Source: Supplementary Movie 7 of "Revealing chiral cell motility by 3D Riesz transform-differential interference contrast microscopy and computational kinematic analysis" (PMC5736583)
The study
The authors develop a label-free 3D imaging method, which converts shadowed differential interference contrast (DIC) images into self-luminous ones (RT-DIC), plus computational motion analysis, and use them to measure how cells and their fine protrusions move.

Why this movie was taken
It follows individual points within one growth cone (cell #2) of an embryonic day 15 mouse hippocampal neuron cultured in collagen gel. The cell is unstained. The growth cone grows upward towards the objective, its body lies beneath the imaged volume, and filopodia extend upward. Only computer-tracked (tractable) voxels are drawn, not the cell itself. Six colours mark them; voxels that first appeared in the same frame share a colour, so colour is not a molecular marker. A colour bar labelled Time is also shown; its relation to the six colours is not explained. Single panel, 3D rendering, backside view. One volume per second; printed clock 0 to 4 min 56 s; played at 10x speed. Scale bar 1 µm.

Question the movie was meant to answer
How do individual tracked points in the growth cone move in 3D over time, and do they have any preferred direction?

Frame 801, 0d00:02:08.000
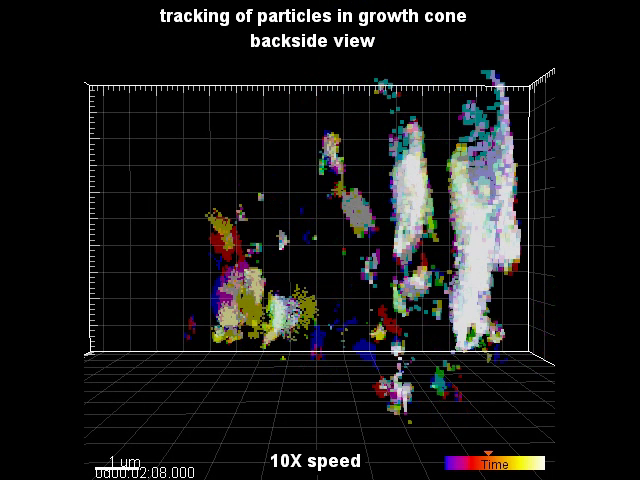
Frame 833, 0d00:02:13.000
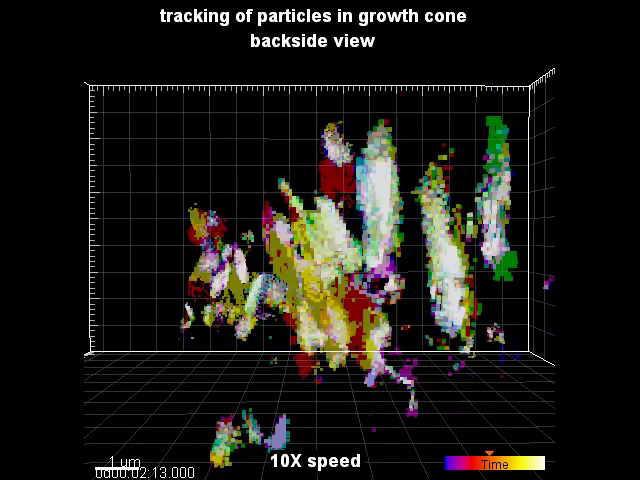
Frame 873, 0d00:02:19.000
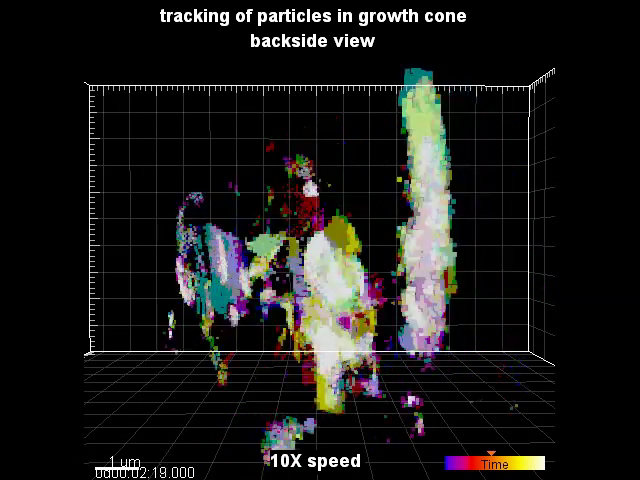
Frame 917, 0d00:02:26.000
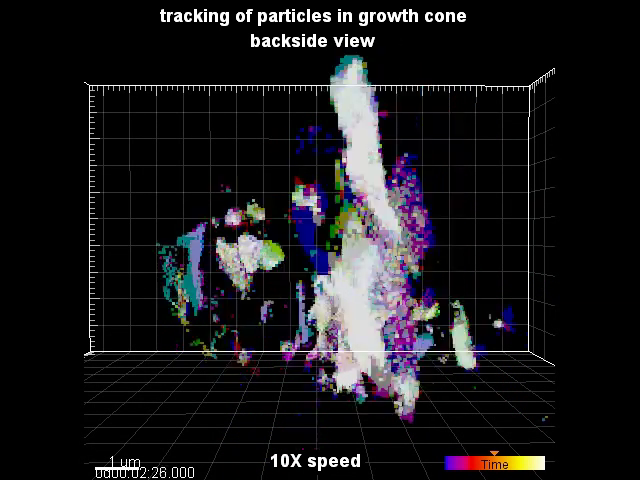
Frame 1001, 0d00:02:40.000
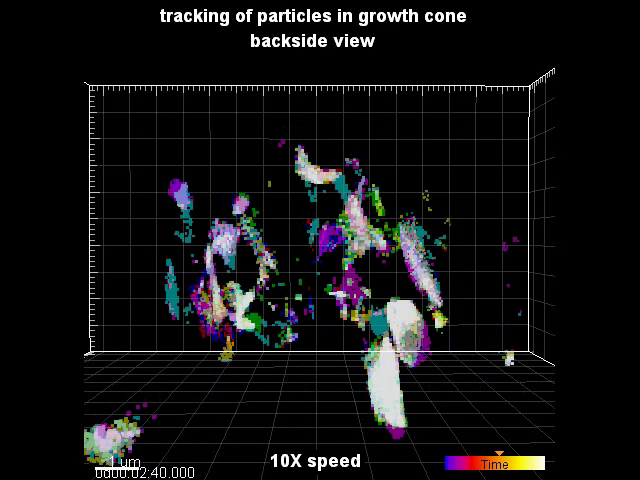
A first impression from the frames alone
One long filopodium folds over within seconds, then partly returns more slowly. Frames: the tall shaft is upright at 2:24, its upper part is tilted at 2:26 while its foot is nearly unmoved, and by 2:32 it lies in an oblique sheet. The notes measured 1.5-2 µm of tip travel in about 2 s and a kink partway along in RT-DIC of the same cell, with neighbouring filopodia staying put. Knowledge: this exceeds filopodial growth and retrograde flow rates (about 0.1-0.2 µm/s), and twist-driven buckling has been seen in filopodia of other cells. Inference: a hinge, release of a tip adhesion or buckling of a loaded shaft fits better than rotation of the base. The gentle sway just before the fold, and the slower return, are what a shaft held under load and then released might show. New cohorts replace old points during the tilt, so the rendered angle alone is not proof.

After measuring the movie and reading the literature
A long filopodium swings sideways within seconds
In one nerve growth cone in collagen, one long finger-like protrusion that stands almost upright tips sideways by about 30 degrees in about six seconds while the gel around it stays still; what makes it move was not tested.

The strongest claim kept rests on one event: one filopodium, one cell, one recording. Tests that would show a cause are missing or negative. Nothing in the data reports adhesion or force, and collagen around the pivot and tip moves no more than one pixel, in a test that recovers imposed one-pixel shifts. The reader's preferred cause, release of a loaded tip, therefore stays a guess.

The movement itself is real. In the tracked-voxel movie the upper shaft shifts 1.24 um in three volumes (2:24-2:27), peak 0.54 um/s. In the RT-DIC movie of the same cell the same shaft can be followed each second from nearly upright to a tilt of about 33 degrees in 6-7 s. From above its distal arm sweeps around a nearly fixed lower end. A neighbouring filopodium measured in the same way keeps its direction. The speed lies in the far tail of the paper's own velocity histogram for this cell.

Three parts of the first reading need trimming. The filopodium tips and bends mildly; it does not fold over, and the large sweep seen from above owes much to foreshortening. The speed was overstated by about half or more: 1.0 um in the two seconds quoted as 1.5-2. The oblique sheet and the return cannot be read from the tracked movie, where several structures merge. RT-DIC suggests a slower swing back, -5 deg/s, with uncertain identity.

Evidence that once looked like elastic release weakened under test. The sweep slows from its start, but two straight phases fit almost as well as a relaxation. The shaft is wavier at 2:31-2:33 than at 2:34, yet nearly straight at 2:30, with differences near half a voxel. Other moments of the movie score as high on a crude flow measure; those viewed look mainly like structures appearing, fading or merging, so rarity is undecided.

The best account is a swing about a compliant place low on the shaft. A swing of the whole filopodium at its base remains a serious rival, because another filopodium hides the root. Scan skew may add to the curvature but not to the lasting displacement.

The source paper reports pooled retraction and rotation and does not single this out. Searching hippocampal filopodia that bend at a low inflection point are already described, as are sweeping and buckling in collagen. What is left as new is one fast, three-dimensional example at one-second sampling: a useful illustration of a known behaviour, cause unknown.

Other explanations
(1) Pivoting of the whole filopodium at its own base (the paper's 'orbital' motion): about 25%. For: fixed lower end, nearly straight arm, only mild curvature. Against: backside view suggests the shaft below the pivot keeps standing at 2:36-2:38, though partly confused with a neighbour. 
(2) Twist-driven buckling: about 6%. For: known in collagen (PMC8960877). Against: no coil; the upper shaft is straightest as the swing starts. 
(3) Two filopodia drawn in turn: about 5% for the tilt, since RT-DIC shows one shaft moving every second beside a separate persisting neighbour. Likely for the tracked 'sheet' after 2:29 and possible for the return. 
(4) Scan skew (40 planes per 1-s stack): about 4%. My estimate is 0.3-0.4 um of shear, about a quarter of it false curvature, so it could explain part of the measured curvature while moving. It cannot explain a lasting 2.5 um displacement or the new angle kept at 2:42-2:45. 
(5) Stage or gel movement: excluded (a check with imposed-shift check; still neighbour).

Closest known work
Nearest: PMC9068697 (opened), rat hippocampal growth cones: 'searching' filopodia (15 of 79) move their distal tips by bending, with the inflection at the cofilin-to-fascin transition; kinks and waves in 2-min movies at 3-s intervals. Same: a hippocampal growth-cone filopodium whose distal part moves about a low inflection. Left as new: a 3D collagen setting, 1-s volumes and a measured speed for one event. 
PMC8960877 (opened): filopodia sweep, bend and buckle, some in collagen I; mean tip rotation 0.4 deg/s free, 0.1 deg/s in collagen. Same: sweeping and bending in collagen. Differs: collagen data from non-neuronal cells; means over long tracks, so only loosely comparable with a single episode of about 5 deg/s tilt. 
PMC5736583 (source, opened): pooled right-screw rotation and retraction. 
PMC2034605 (abstract only): forces of single filopodia, no swing in the abstract.

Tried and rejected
First background-drift test, replaced because the static grid biased it; the grid-free version with imposed shifts works (a first attempt failed with an error). Local fibre test in a check has the same grid bias and is not used. Lower-shaft tilt trace: jumps to a neighbour from frame 313. Azimuth at frame 321: locked onto a neighbour. Rarity by Movie 5 blue signal: event high but not an outlier. Rarity by optical flow: other frames score higher, but mostly from structures appearing or fading. Exponential relaxation as evidence for release: not distinguished from two-phase motion. Wavy-then-straight as evidence for load: equivocal. Handedness of the swing: projection and noisy colour signs.

